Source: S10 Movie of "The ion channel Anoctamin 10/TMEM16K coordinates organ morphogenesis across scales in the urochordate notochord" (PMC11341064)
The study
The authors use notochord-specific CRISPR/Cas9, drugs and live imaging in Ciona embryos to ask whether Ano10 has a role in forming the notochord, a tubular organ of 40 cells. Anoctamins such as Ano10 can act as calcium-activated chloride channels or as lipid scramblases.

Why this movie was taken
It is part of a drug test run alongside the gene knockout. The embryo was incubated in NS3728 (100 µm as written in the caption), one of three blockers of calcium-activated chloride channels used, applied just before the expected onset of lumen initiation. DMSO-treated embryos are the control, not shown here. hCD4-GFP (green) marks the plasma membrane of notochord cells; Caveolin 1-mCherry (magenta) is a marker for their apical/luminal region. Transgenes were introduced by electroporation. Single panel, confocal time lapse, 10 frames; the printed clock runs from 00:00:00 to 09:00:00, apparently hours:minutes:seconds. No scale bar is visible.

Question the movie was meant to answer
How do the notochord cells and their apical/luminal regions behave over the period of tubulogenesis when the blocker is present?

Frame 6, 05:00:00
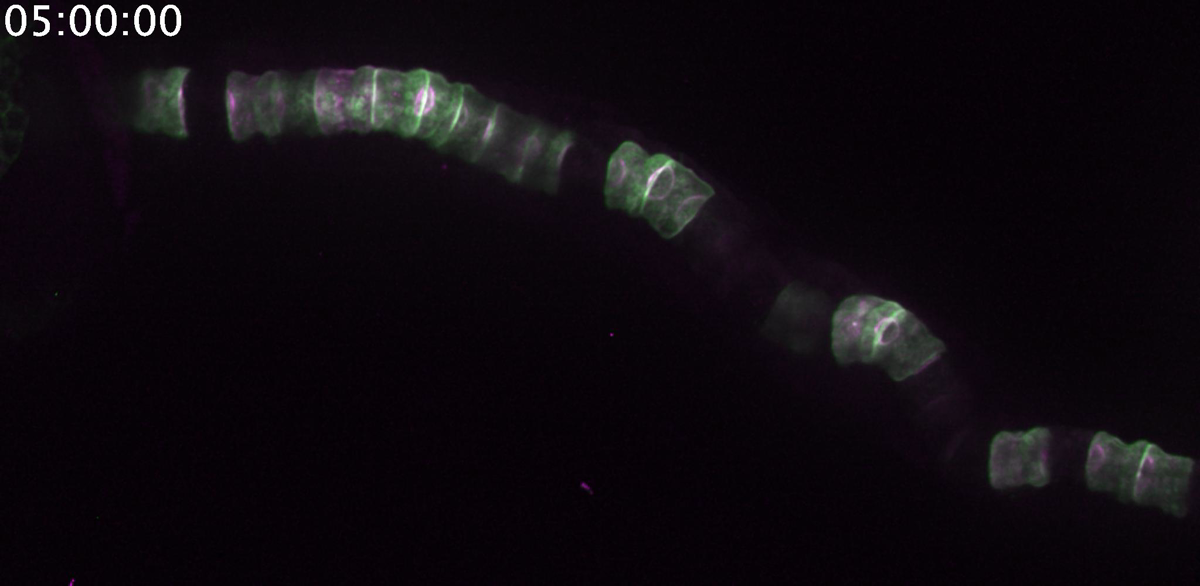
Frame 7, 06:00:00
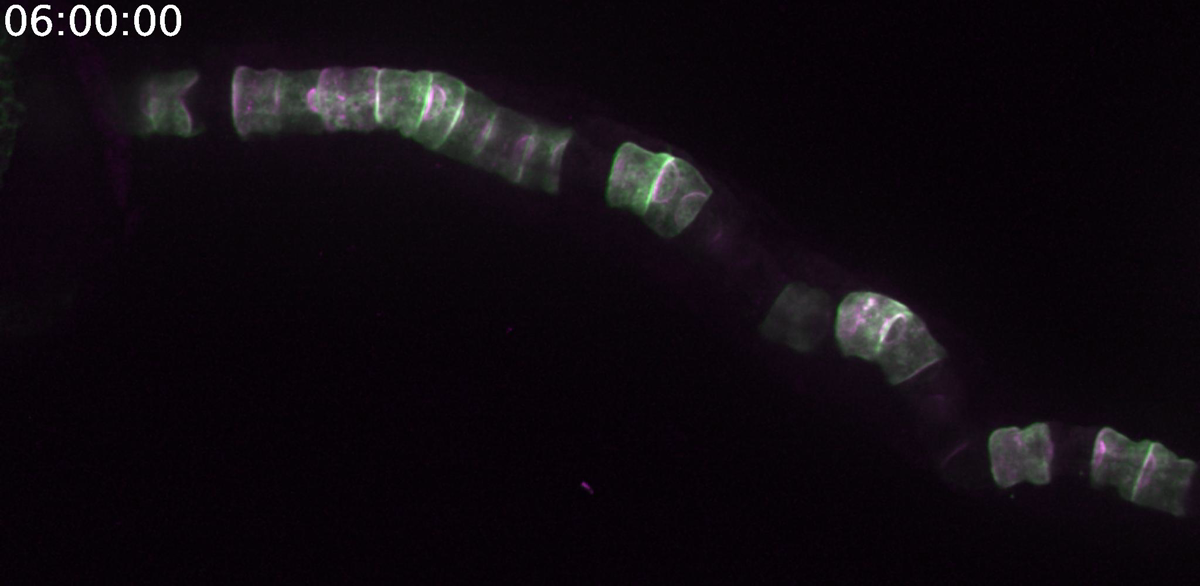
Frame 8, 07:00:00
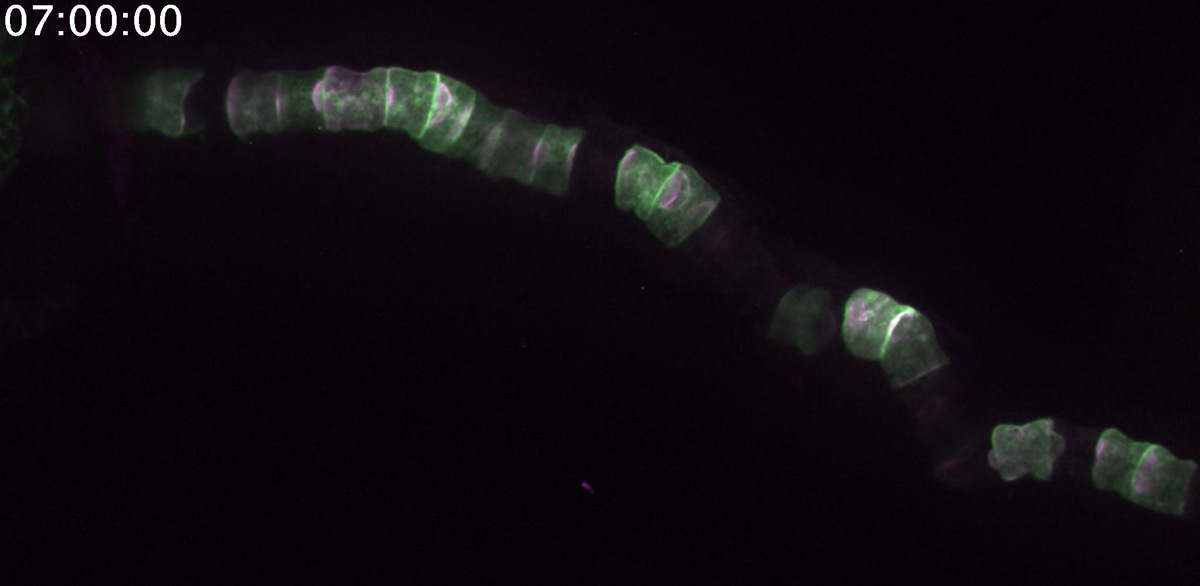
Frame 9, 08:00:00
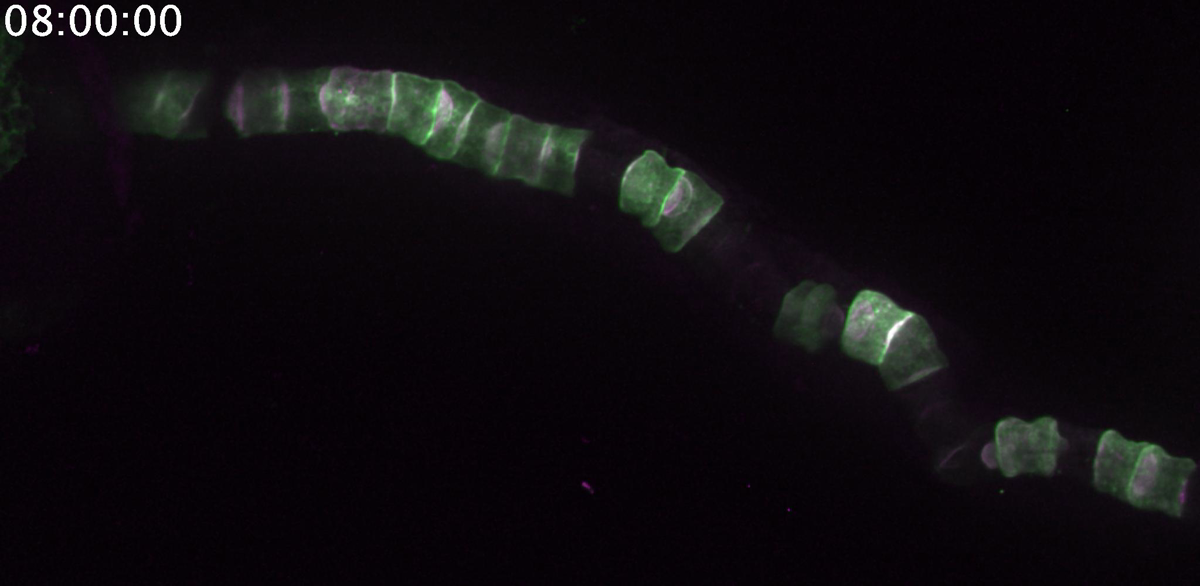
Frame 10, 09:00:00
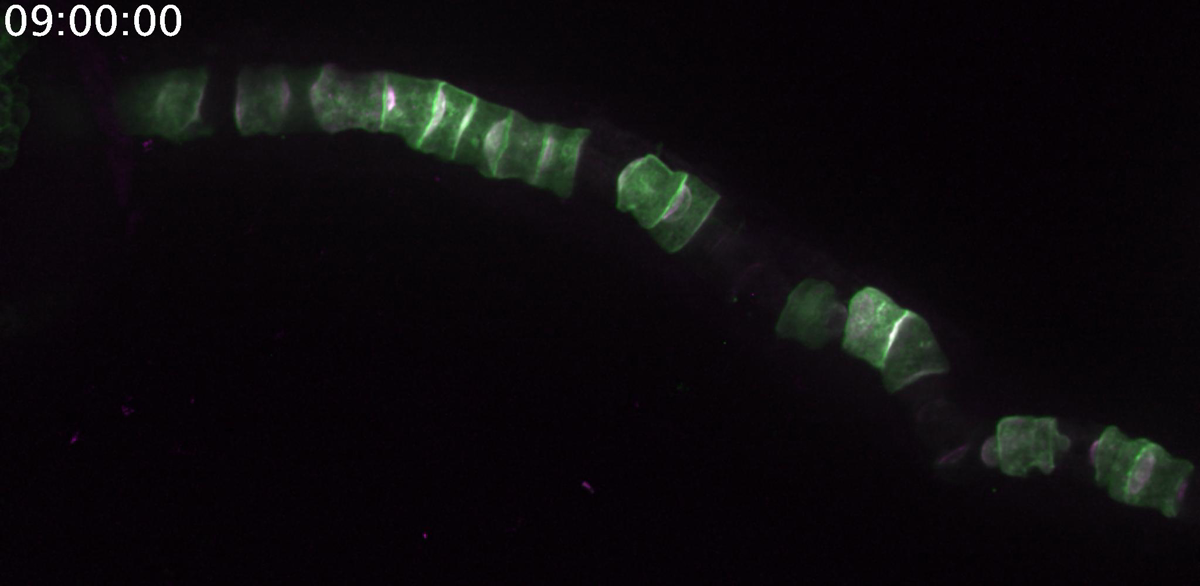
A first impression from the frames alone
Rounded Caveolin 1-rich knobs project from transverse faces into unlabelled neighbours. Seen: from 07:00 the cell pushes out rounded, Caveolin 1-mCherry-rich knobs with relatively little hCD4-GFP. The trunkward one is large at 08:00 and persists at 09:00, so it lasts hours, unlike a typical minutes-long bleb. Known: at these faces a normal notochord pair builds a fluid-filled lens between two apical membranes. Inference: when fluid does not hold the partner away, a weak or over-pressurised apical cortex may herniate into the space or the neighbour (inverse blebbing gone outward). Alternatively, the cell is outlining its side of a shared pocket into which labelled vesicles were shed. Either would be an apical phenotype beyond 'small lumen'.

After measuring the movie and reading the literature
Notochord cells bulge outward in two blocker movies
In one sea squirt embryo treated with a chloride-channel blocker, a notochord cell grows rounded knobs on both end faces, where it would normally be hollowed by fluid, and in one cell of an embryo given a second blocker similar knobs on both faces later turn into hollows.

Each Ciona notochord cell normally makes an apical patch mid-way across each end face. Fluid collects between facing patches and both cells become hollowed, as the source paper draws it. The first reader saw the opposite with NS3728: rounded knobs pointing out of an isolated cell.

The knobs are there. Both faces bulge from 07:00, and by 09:00 the trunkward knob is 14 x 33 px and the tailward one about 13 x 29 px. The cell does not shrink. "Caveolin-rich" is right for one knob of two (magenta/green 1.18 against 0.83 in the body; the other 0.79), and both contain plenty of GFP. By eye, 6 faces on 5 cells in this embryo carry such caps, one of them ambiguous, and at least one face is concave.

The best evidence for what they are comes from a second blocker, T16A. There the neighbours are dimly labelled and the partner's lumen shows as a ring. Filled, Caveolin-rich caps lie inside or against such rings on 3 faces of 2 cells, and in one cell both caps flatten at 08:00 and become hollows by 08:30-09:30. I infer that the NS3728 knobs are also apical surface bulging into a lumen that lies mostly in the partner. This is not shown: no ring is seen around them and neither inverts.

Several results go against this reading. NPPB, the third blocker, shows no convincing case. The colour ratio fails as an apical test: a lens between two labelled cells scores below the cell body, and the neighbour's own apical line scores above the knobs. In the T16A cell an arc lies inside the outline before the trunkward cap forms, and that cap later looks like a thin crescent. The main rival is therefore the neighbour's lumen or label shed into it. The filled look, four to six times the neighbour's signal, speaks against a plain lumen, but a projection of a bright shell could look filled too.

In the two controls, 0 of about 14 labelled cells cropped show small filled caps; their lumens are dark with thin rims and faces go flat to concave. That count is by eye, at 20-30 min intervals. Whether the drug causes the bulges, and whether the cortex is weak, is untested.

The paper shows this embryo in S6 Fig D, with insets that omit this cell; the text read treats lumen size and curvature only. The nearest paper opened describes outward blebs of basal membrane in the same tissue (PMC13042197). Apical domes and their reversal were not found, but searches covered titles and abstracts only.

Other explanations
(a) A lumen pocket in the neighbour, outlined by the neighbour's Cav1-rich apical membrane or holding labelled material shed into it (about 0.33). For: round lumens in weakly labelled cells beside bright ones are normal (S1 frames 4-6, S7 frames 7-9); the bulge on the dim NS3728 cell looks ring-like; the neighbour's own apical line has a higher magenta/green than the knobs. Against: control pockets are dark with thin rims, while the knobs look filled, with green about 4-6 times the neighbour and above its apical line (48-61 vs 18-30). A maximum projection of a bright shell can also look filled, and shed label would be filled, so this is not decisive.
(b) Dying or fragmenting cell or blebbing (about 0.1). For: hours under drug, both faces. Against: no shrinkage, mid-face only, persistent; similar caps in one S8 cell flatten and become hollows.
(c) Crawling lamella or lateral interdigitation (about 0.05). For: control cells push large lobes at crawling stage (S1 frames 7-8). Against: those lobes are larger, not mid-face and not Cav1-rich.
(d) Projection or drift artefact (about 0.02). Against: two faces, three consecutive frames, both channels.

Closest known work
Nearest opened: PMC13042197 (preprint, passages): same tissue; loss of cortex-membrane linkage makes BASAL membrane bleb outward, and myosin/ROCK inhibition reduces lumen growth. Left as new: outward domes on the apical/transverse faces, and a change from dome to hollow in one cell. PMC11341064 (source, opened in parts): same movies; reports small lumens, not outward faces. PMC7661463 (review, passages): apical SLC26a-alpha, cortical actin/ERM and lumen expansion; no outward dome in the passages returned. Abstracts only: PMC8329733 and PMC9930133, hepatocyte apical bulkheads crossing a lumen, organised partitions in another cell type; PMC9944300, inverse blebs and giant vacuoles in endothelium, opposite in sign; PMC10007804 and PMC9698811, reduced notochord lumen after DYRK1 or NFAT5 loss, no such caps in the abstracts.

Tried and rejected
Rejected: noise or compression (both channels, three frames); cell shrinkage; both knobs Cav1-rich (1 of 2); unique to one cell. Came out against or undecided: the magenta/green ratio as an apical test (a known lens scores below the body, the neighbour's apical line above the knobs); inversion in NS3728 (0 of 2 knobs); repeat in NPPB (0, though it hardly forms lumens, so a weak test). Searched S1 and S7: dark lumens in neighbours and large crawling lobes, no small filled mid-face caps. Not excluded: a brief convex stage in controls between 20- or 30-min frames, or caps hidden where partners are equally bright. Needed but not possible: lumen dye, z-stacks, cortex markers, blinded count. Main change on checking: causal wording removed, probabilities lowered, rival (a) raised.

